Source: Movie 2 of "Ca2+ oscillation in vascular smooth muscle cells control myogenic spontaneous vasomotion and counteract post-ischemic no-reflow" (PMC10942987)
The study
The authors use two-photon microscopy in pentobarbital-anaesthetised mice to film the walls of brain surface arteries through a cranial window. They study vasomotion, the spontaneous rhythmic movement of the vessel wall, in a stroke model in which a filament blocks the middle cerebral artery (MCA) for 2 h and is then withdrawn.

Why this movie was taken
It compares the MCA of one SMACreER:Ai47 mouse before ischemia (left panel, "Before") and after 2 h occlusion plus 22 h reperfusion (middle panel, "Occ.2h Rec.22h"). Green is GFP in smooth muscle cells of the vessel wall; it marks the cells and is not a calcium sensor. The short blue line appears to mark where wall position was measured. The right panel plots vessel radius change (ΔR/R0) over time: dashed line before, solid line after; its scale bars are 2% and 20 s. Image scale bar 60 µm. The printed clock runs from 1.6 to 160 s over 100 frames, about 1.6 s per frame.

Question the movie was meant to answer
How does the arteriole wall move over time in each condition, and does the movement differ between them?

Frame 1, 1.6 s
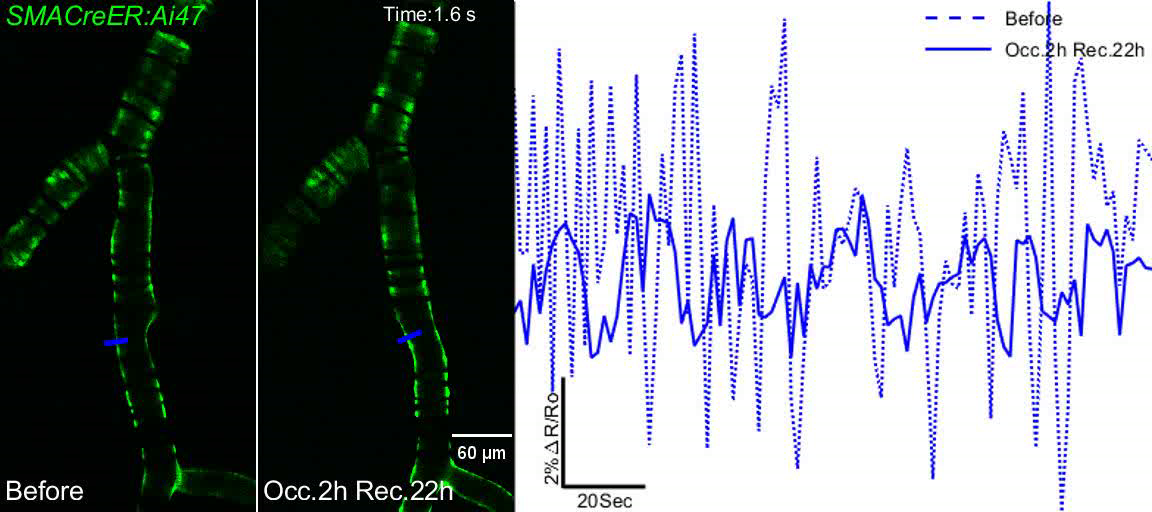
Smooth muscle cells wrap this branching brain surface artery and set its radius by contracting and relaxing. GFP shows them as crosswise bands where the focal plane grazes the wall, as in the upper trunk and side branch; farther down it cuts through the lumen, so the wall appears as two beaded lines. In arteries generally, rhythmic calcium release and entry drive myosin contraction, and gap junctions coordinate neighbouring cells into vasomotion, often near 0.1 Hz. GFP here reports only where the cells are, so calcium must be inferred. The experiment asks whether this rhythm survives 2 h of occlusion and 22 h of reperfusion.

At this instant the artery keeps its smooth muscle coat after stroke: banding persists, the lumen is about as wide as before, and there is no gross collapse or spasm. Motion cannot be read from one frame, but the radius traces are already plotted in full. Before ischemia the wall makes large, frequent swings, spanning roughly 9% at the extremes; afterward it stays within about 3%, with slower, irregular undulations. So the muscle is present but moves less, probably from impaired calcium cycling, coupling or contractility, or a stiffer wall. Sampling every 1.6 s could alias heartbeat or breathing into the faster swings.

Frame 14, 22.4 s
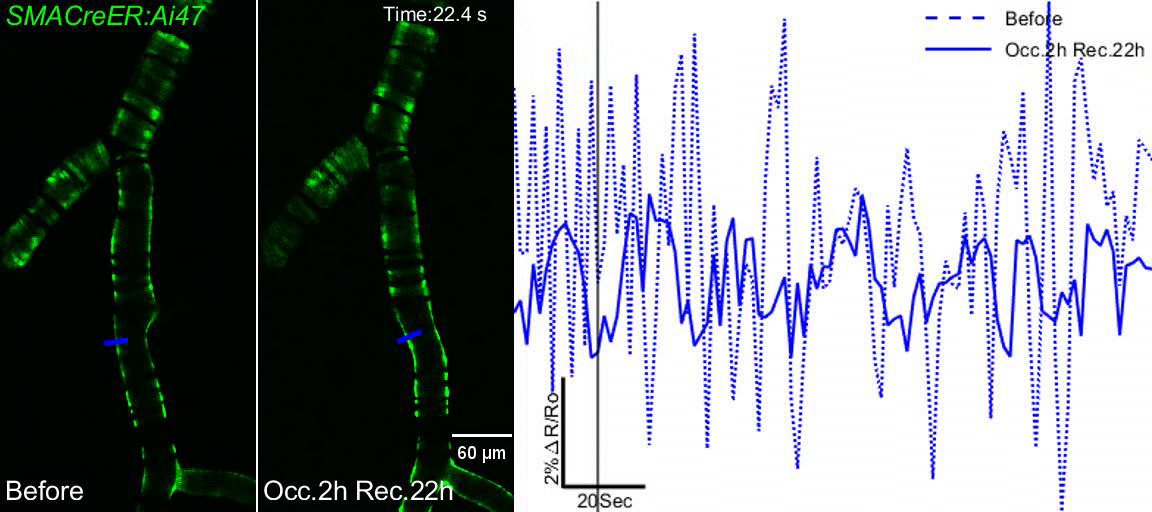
After stroke, the artery first wobbles by up to about 1.4% until 8 s, then widens and narrows through one slow, weak cycle, probably as its smooth muscle relaxes and shortens. The radius climbs from 8 s to a peak near 14 s, then falls about 2.4% to a trough at 20.8 s. Before ischemia, the same span holds five peaks, roughly 3 to 5 s apart, with swings up to about 6%. The healthy wall therefore repeatedly reverses direction while the injured wall makes one main excursion.

With a radius of roughly 17 µm, these changes are about 0.4 and 1 µm. The GFP-labelled walls do not visibly follow either trace, although a 1 µm shift in walls this sharply outlined should show. Image stabilisation or video compression may have removed it, so the swings rest on the plotted measurement. The stable band arrangement shows no visible cell loss or spasm over this interval.

The residual cycle suggests the injured muscle can still relax and shorten, perhaps with weaker or less synchronized calcium signals, though passive pressure changes could also move the wall. The pre-stroke swings are faster than the 0.1 Hz mentioned earlier and get only two or three samples per cycle, so their true frequency is uncertain.

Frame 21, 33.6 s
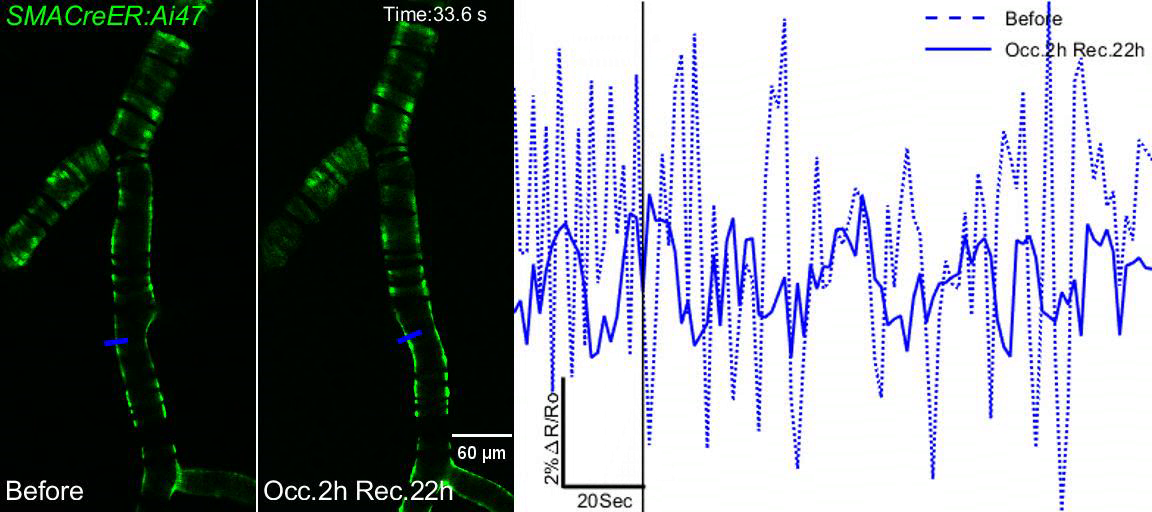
After stroke, the smooth muscle probably relaxes again and lets the artery recover from its trough. Radius hesitates until about 26 s, then climbs about 2.3% to a brief plateau at 30 to 32 s. That puts the two wide phases roughly 16 s apart, suggesting a weak slow rhythm near 0.06 Hz, though two cycles cannot establish one. The radius then drops about 1.4% in a single sample at 33.6 s, and the plotted trace rebounds at the next point, so this is more likely a brief mechanical jolt or measurement noise than a full contraction.

Before ischemia, the wall peaks three times here, near 26, 29 and 32 s, and is narrowing again now. Peaks two frames apart sit at the sampling limit, so the swing size is more trustworthy than its rate. The marked line crosses only one wall, so small shifts of the whole vessel could also contribute. The GFP-labelled bands keep their arrangement, showing no visible cell loss or spasm.

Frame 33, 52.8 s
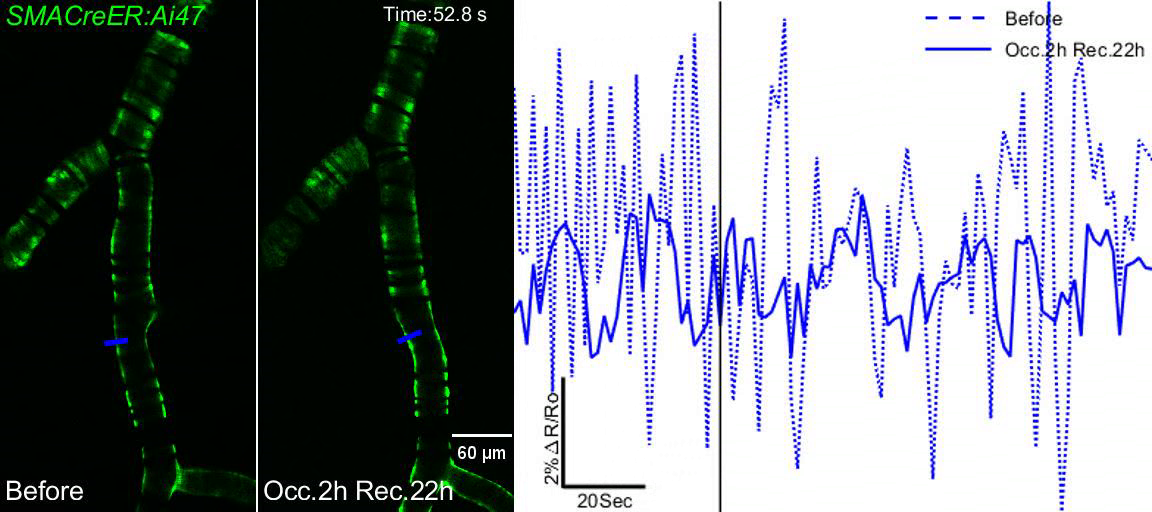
After stroke, the smooth muscle lets the artery stay wide until about 40 s, then narrow. The radius rebounds from the 33.6 s dip at the very next sample, supporting a brief jolt or noise, then falls about 2.3% from its plateau to a trough at 46.4 s. Most of that fall takes only about 3 s, probably a weak contraction, though a drop in pressure could do the same. The partial recovery that follows is broken by another single-sample spike near 51 s.

The wide phase therefore runs from about 30 to 40 s, so my earlier 16 s spacing was too short; troughs roughly 25 s apart suggest nearer 0.04 Hz.

Before ischemia, the artery widens about 7% from 35 to 43 s with one setback, plunges over 4.5% in one sample at 44.8 s, and rebounds about 5% to its widest so far at 46.4 s. It then narrows 7.5% by 49.6 s and regains over 4% in the next sample. Reversals this fast cannot be resolved and may mix vasomotion with heartbeat, breathing or measurement scatter, so the deep troughs 14 s apart are not evidence of a slow cycle beneath them. The GFP-labelled muscle bands stay in place, so the difference lies in the plotted movement rather than visible muscle loss.

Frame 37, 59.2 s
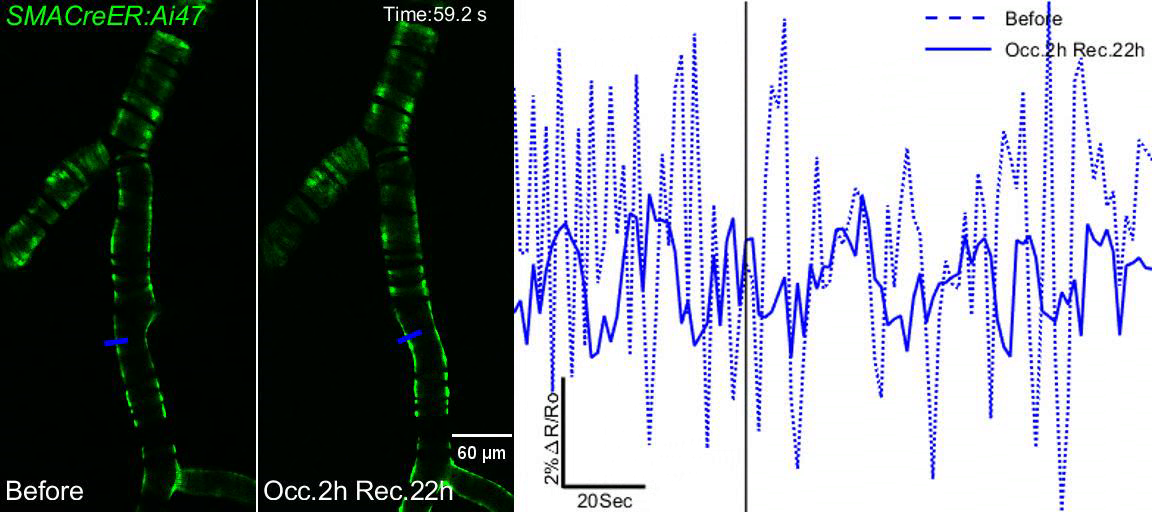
After stroke, the artery widens again, but unsteadily. Its radius rises about 1.9% from 52.8 to 56 s, falls about 1.6% in a single sample, then regains about 1.2% by 59.2 s. The overall widening probably reflects partial smooth muscle relaxation. The notch at 57.6 s resembles the earlier one-sample dips, so whole-vessel jolts or measurement error remain more likely than a full contraction and relaxation in about 3 s. Wide phases near 14, 35 and 58 s loosely support a slow rhythm of 0.04 to 0.05 Hz, though fluctuations this large nearly hide it.

Before ischemia, the wall narrows to a trough near 56 s, then widens about 2.5% by 59.2 s. This is a small swing for healthy muscle and only slightly larger than the injured one, so vasomotion waxes and wanes and short windows can understate the deficit. The opposite directions mean little, because these are separate recordings. The GFP-labelled muscle bands show no visible rearrangement.

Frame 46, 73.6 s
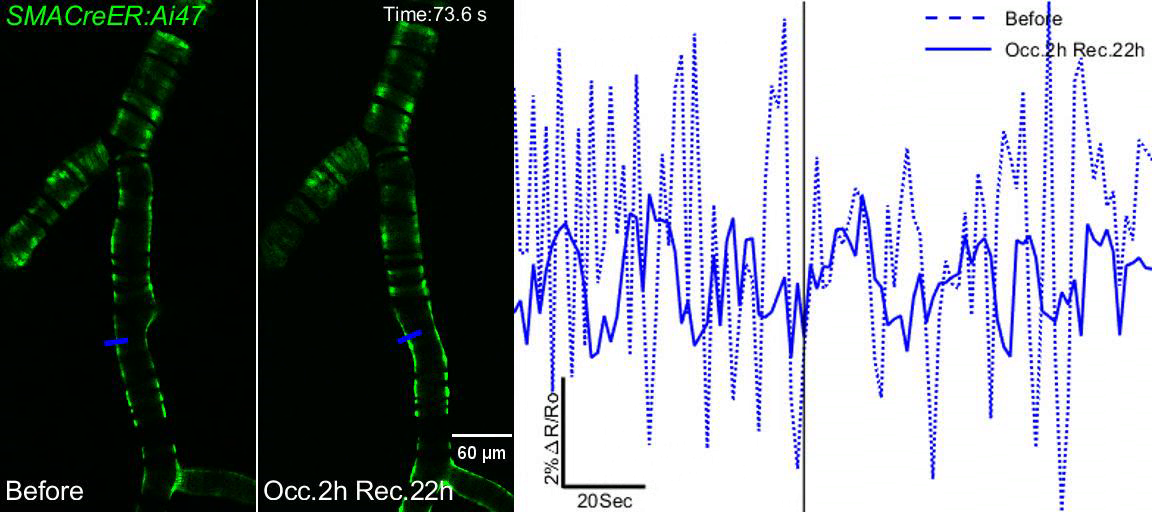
Before ischemia, the artery makes one of its largest swings so far, probably as its smooth muscle contracts, relaxes and contracts again. The radius first drops about 3% to a trough at 62.4 s, climbs about 7.5% to a peak at 68.8 s with a brief pause on the way, then falls about 8.2% by 72 s and is recovering now. This cycle of roughly 10 s spans about six samples, so unlike the earlier fast swings it is slow enough to be resolved, and its duration suits vasomotion near 0.1 Hz. One cycle does not make a rhythm, though. A fall of 8% is about 1.4 µm, yet the GFP-labelled walls do not visibly move with it, so the plotted measurement remains the only record of this swing.

After stroke, the wall narrows about 1.4% by 62.4 s and stays low. It widens only about 0.7% by 68.8 s, then jitters by 1 to 1.4% between samples. Troughs near 21, 46 and 70 s support the weak rhythm near 0.04 Hz, though this last one lies within the jitter.

The GFP-labelled coat looks unchanged in both conditions, so the deficit still points to weaker activation, weaker coordination or a stiffer wall rather than visible muscle loss.

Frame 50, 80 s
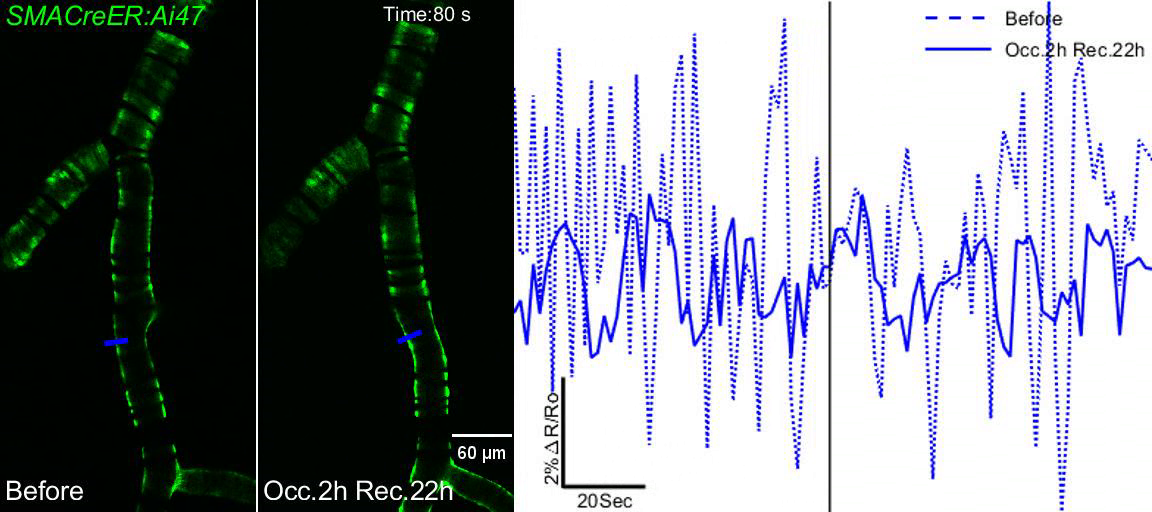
Before ischemia, the smooth muscle probably relaxes and lets the artery rebound from its deep trough, then quickly tightens again. Radius rises about 5.7% from 72 s to a peak at 76.8 s, falls about 2.4% in one sample and holds there to 80 s. This peak follows the last one by 8 s, a spacing within the 0.05 to 0.25 Hz usually assigned to vasomotion (PMC12361817), but two peaks do not establish a rhythm. It stands about 2.5% lower and its tip is a single sample, so successive swings differ in size, perhaps as coupling or calcium release fluctuates.

After stroke, the artery widens about 1.3% by 75.2 s, dips only about 0.4%, regains that and levels off. Because this gain holds instead of reversing like the earlier jitter, it probably marks partial relaxation out of the low phase near 70 s, although a slow rise in pressure could produce it too. The GFP-labelled coat shows no visible change, so a weak response remains in muscle that is still present.

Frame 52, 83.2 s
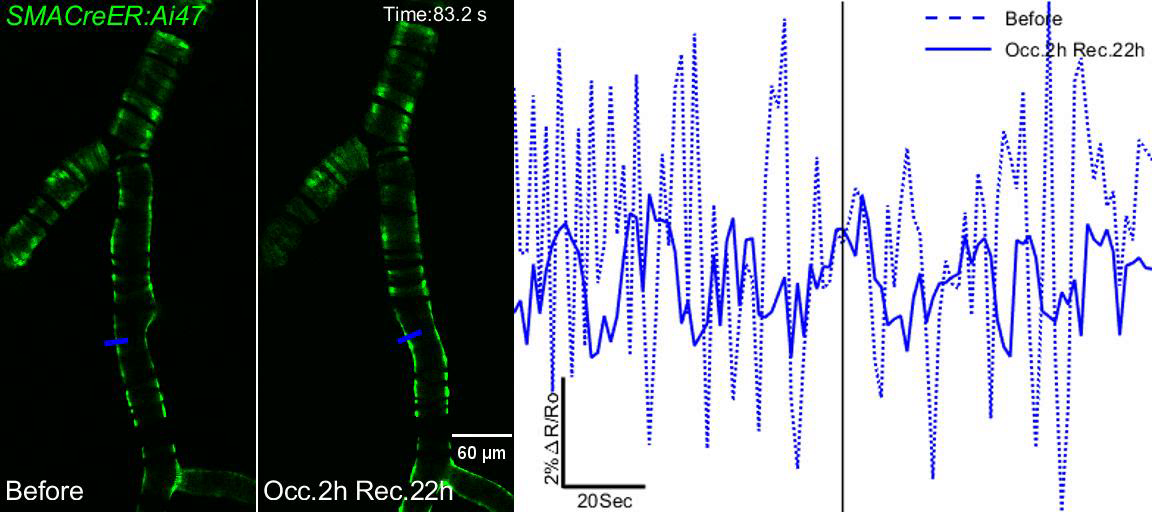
After stroke, the smooth muscle probably relaxes a little further and lets the artery widen. Radius steps up about 0.7% by 81.6 s and holds at 83.2 s, completing a stepwise gain of roughly 1.9% since 73.6 s. That sustained climb supports the partial relaxation proposed at 80 s over single-sample jitter, though rising pressure could still stretch the wall passively. This wide phase follows the one near 58 s by about 24 s, loosely fitting the weak 0.04 Hz rhythm.

Before ischemia, the wall also widens by only about 0.9%, then barely moves. Healthy vasomotion is in a quiet stretch, so the two conditions look alike here; the deficit lies in the missing large swings, not in every moment. The meeting traces do not mean equal radii, since each is scaled to its own baseline. The GFP-labelled muscle bands are unchanged.

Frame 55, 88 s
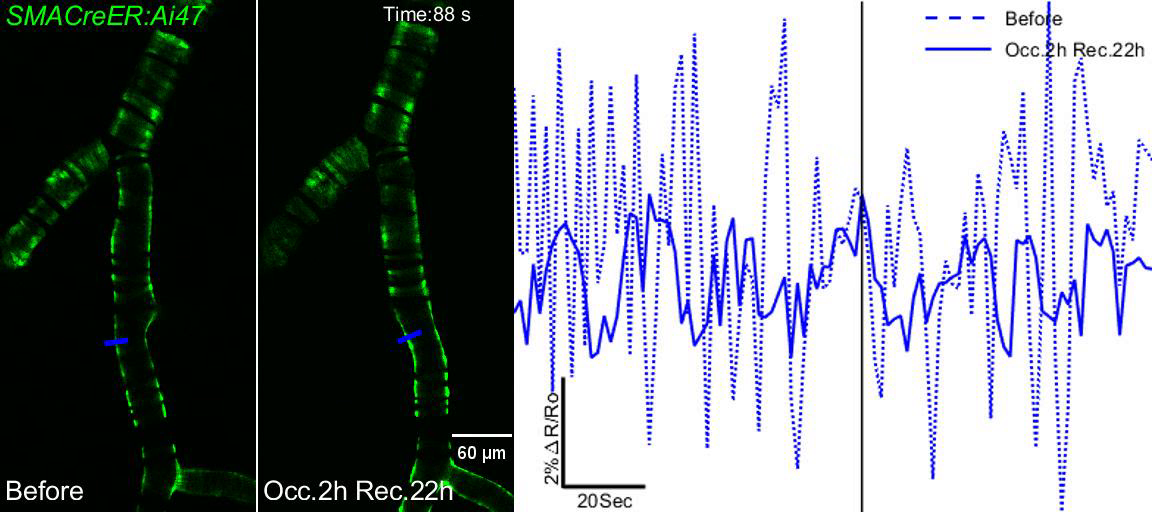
After stroke, the artery reaches the top of its slow widening, after a brief narrowing. Radius falls about 0.5% over two samples to 86.4 s, then jumps about 1.1% by 88 s, matching its widest point so far, near 35 s. It now stands almost 3% above its low near 70 s. The last jump alone could be a jolt, but it sits on a climb that has lasted more than 14 s, so the wide phase is probably real. Injured smooth muscle may therefore still relax appreciably, or pressure may be stretching the wall; what it lacks is frequent, large reversals. Wide phases now fall 21 to 30 s apart, so the 0.04 Hz rhythm remains loose.

Before ischemia, the wall widens only about 1% to a peak at 86.4 s, then barely narrows. That peak follows the one at 76.8 s by about 10 s, but it is too small and too irregularly placed among earlier peaks to show that a 0.1 Hz rhythm is continuing. The GFP-labelled coat is unchanged in both conditions.

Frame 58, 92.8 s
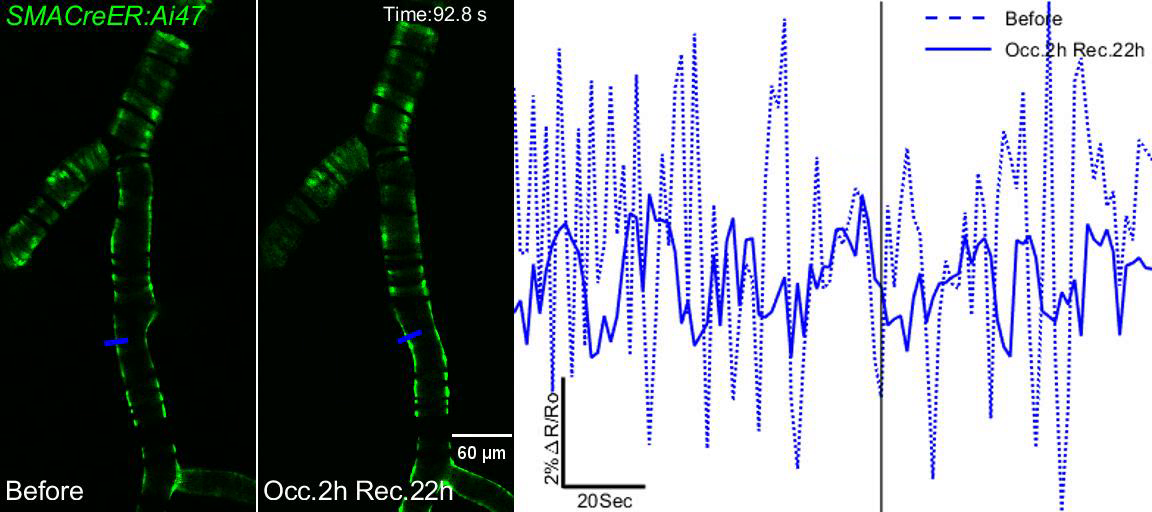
Before ischemia, the smooth muscle probably contracts together and ends the quiet stretch. The artery narrows about 3.7% from 88 s, reaching a trough now. Because this fall continues across three samples, it is unlikely to be a single jolt, and its roughly 6 s descent from the 86.4 s peak is compatible with vasomotion near 0.1 Hz. The plotted trace then regains nearly all of this in one sample, too fast to resolve and perhaps partly whole-vessel motion.

After stroke, the wall also narrows without reversing, but only about 1.7%, with most of the loss between 89.6 and 91.2 s. This graded descent supports a real crest at 88 s and suggests that injured muscle can still shorten, though less, unless falling pressure is letting the wall recoil. The shared direction implies no synchrony between separate recordings. The GFP-labelled coat is unchanged, so the weaker narrowing again has no visible muscle loss to explain it.

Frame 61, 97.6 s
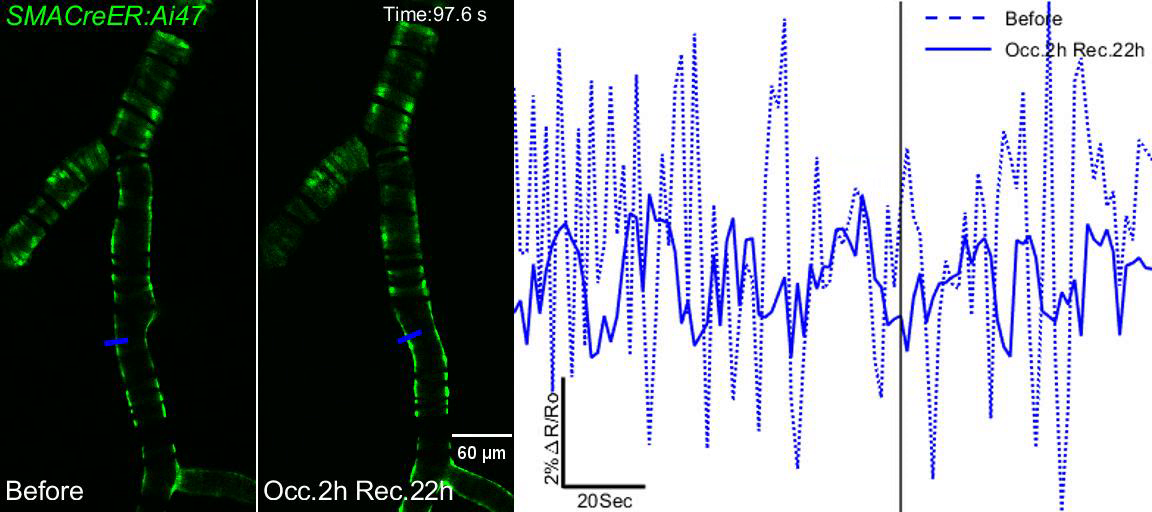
Before ischemia, the smooth muscle probably relaxes and lets the artery widen out of its trough. Radius jumps about 3.6% by 94.4 s, slips back about 1.5% at 96 s, then regains nearly all of that by 97.6 s. Even at the dip, the artery stays about 2% wider than at 92.8 s, so most of the widening is probably real. The one-sample notch could be a poorly sampled fast swing or whole-vessel motion.

After stroke, the artery narrows a further 0.7% by 94.4 s, then stays nearly flat for two samples. The full descent from the 88 s crest is therefore about 2.4%, comparable to its earlier slow falls. This low phase begins about 24 s after the one near 70 s, strengthening the case for a weak rhythm near 0.04 Hz, although slow pressure changes could still drive it. While healthy muscle reverses promptly, the injured wall lingers in its narrow state, suggesting slower or weaker relaxation. The GFP-labelled coat shows no visible change in either condition.

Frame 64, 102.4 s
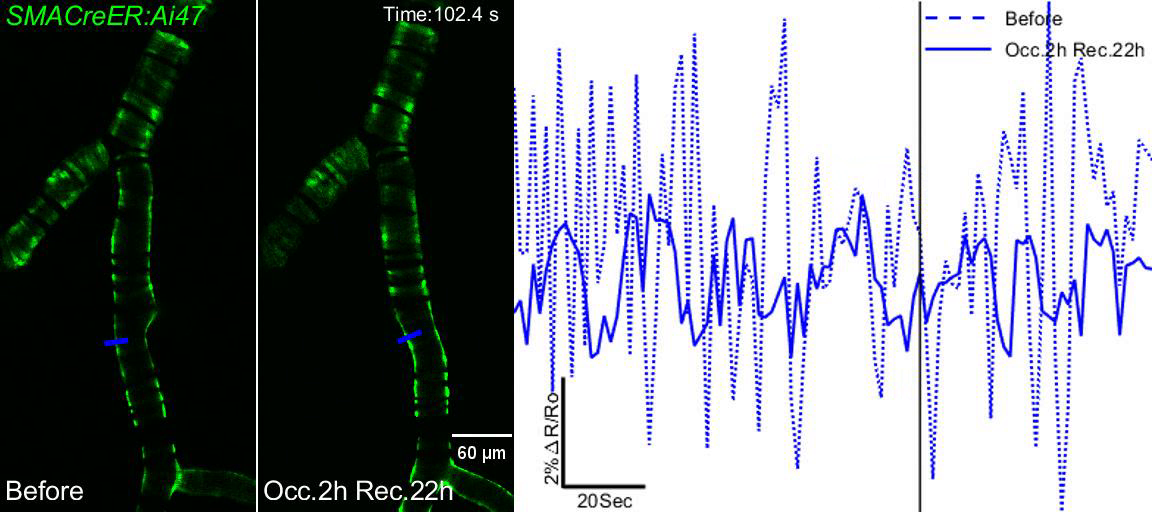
Before ischemia, the smooth muscle probably completes its relaxation and then begins to contract. The artery widens another 1% to a peak at 99.2 s, about 13 s after the 86.4 s peak, but a smaller peak at 94.4 s falls between them, so no single cycle length can be read from this stretch. It then narrows about 1.2% and slows, losing only about 0.3% more by 102.4 s. This shoulder could be a pause within a longer contraction or simply a weak swing.

After stroke, the artery first narrows about 0.6% to its low at 99.2 s, then widens about 1.4% over two samples. That low corrects the timing at 97.6 s: it falls about 29 s after the one near 70 s, so the slow rhythm is looser than I suggested. The quick widening also weakens my idea of sluggish relaxation, although jitter of this size has occurred before. The GFP-labelled coat is unchanged, so size of movement, more than speed, separates the two conditions here.

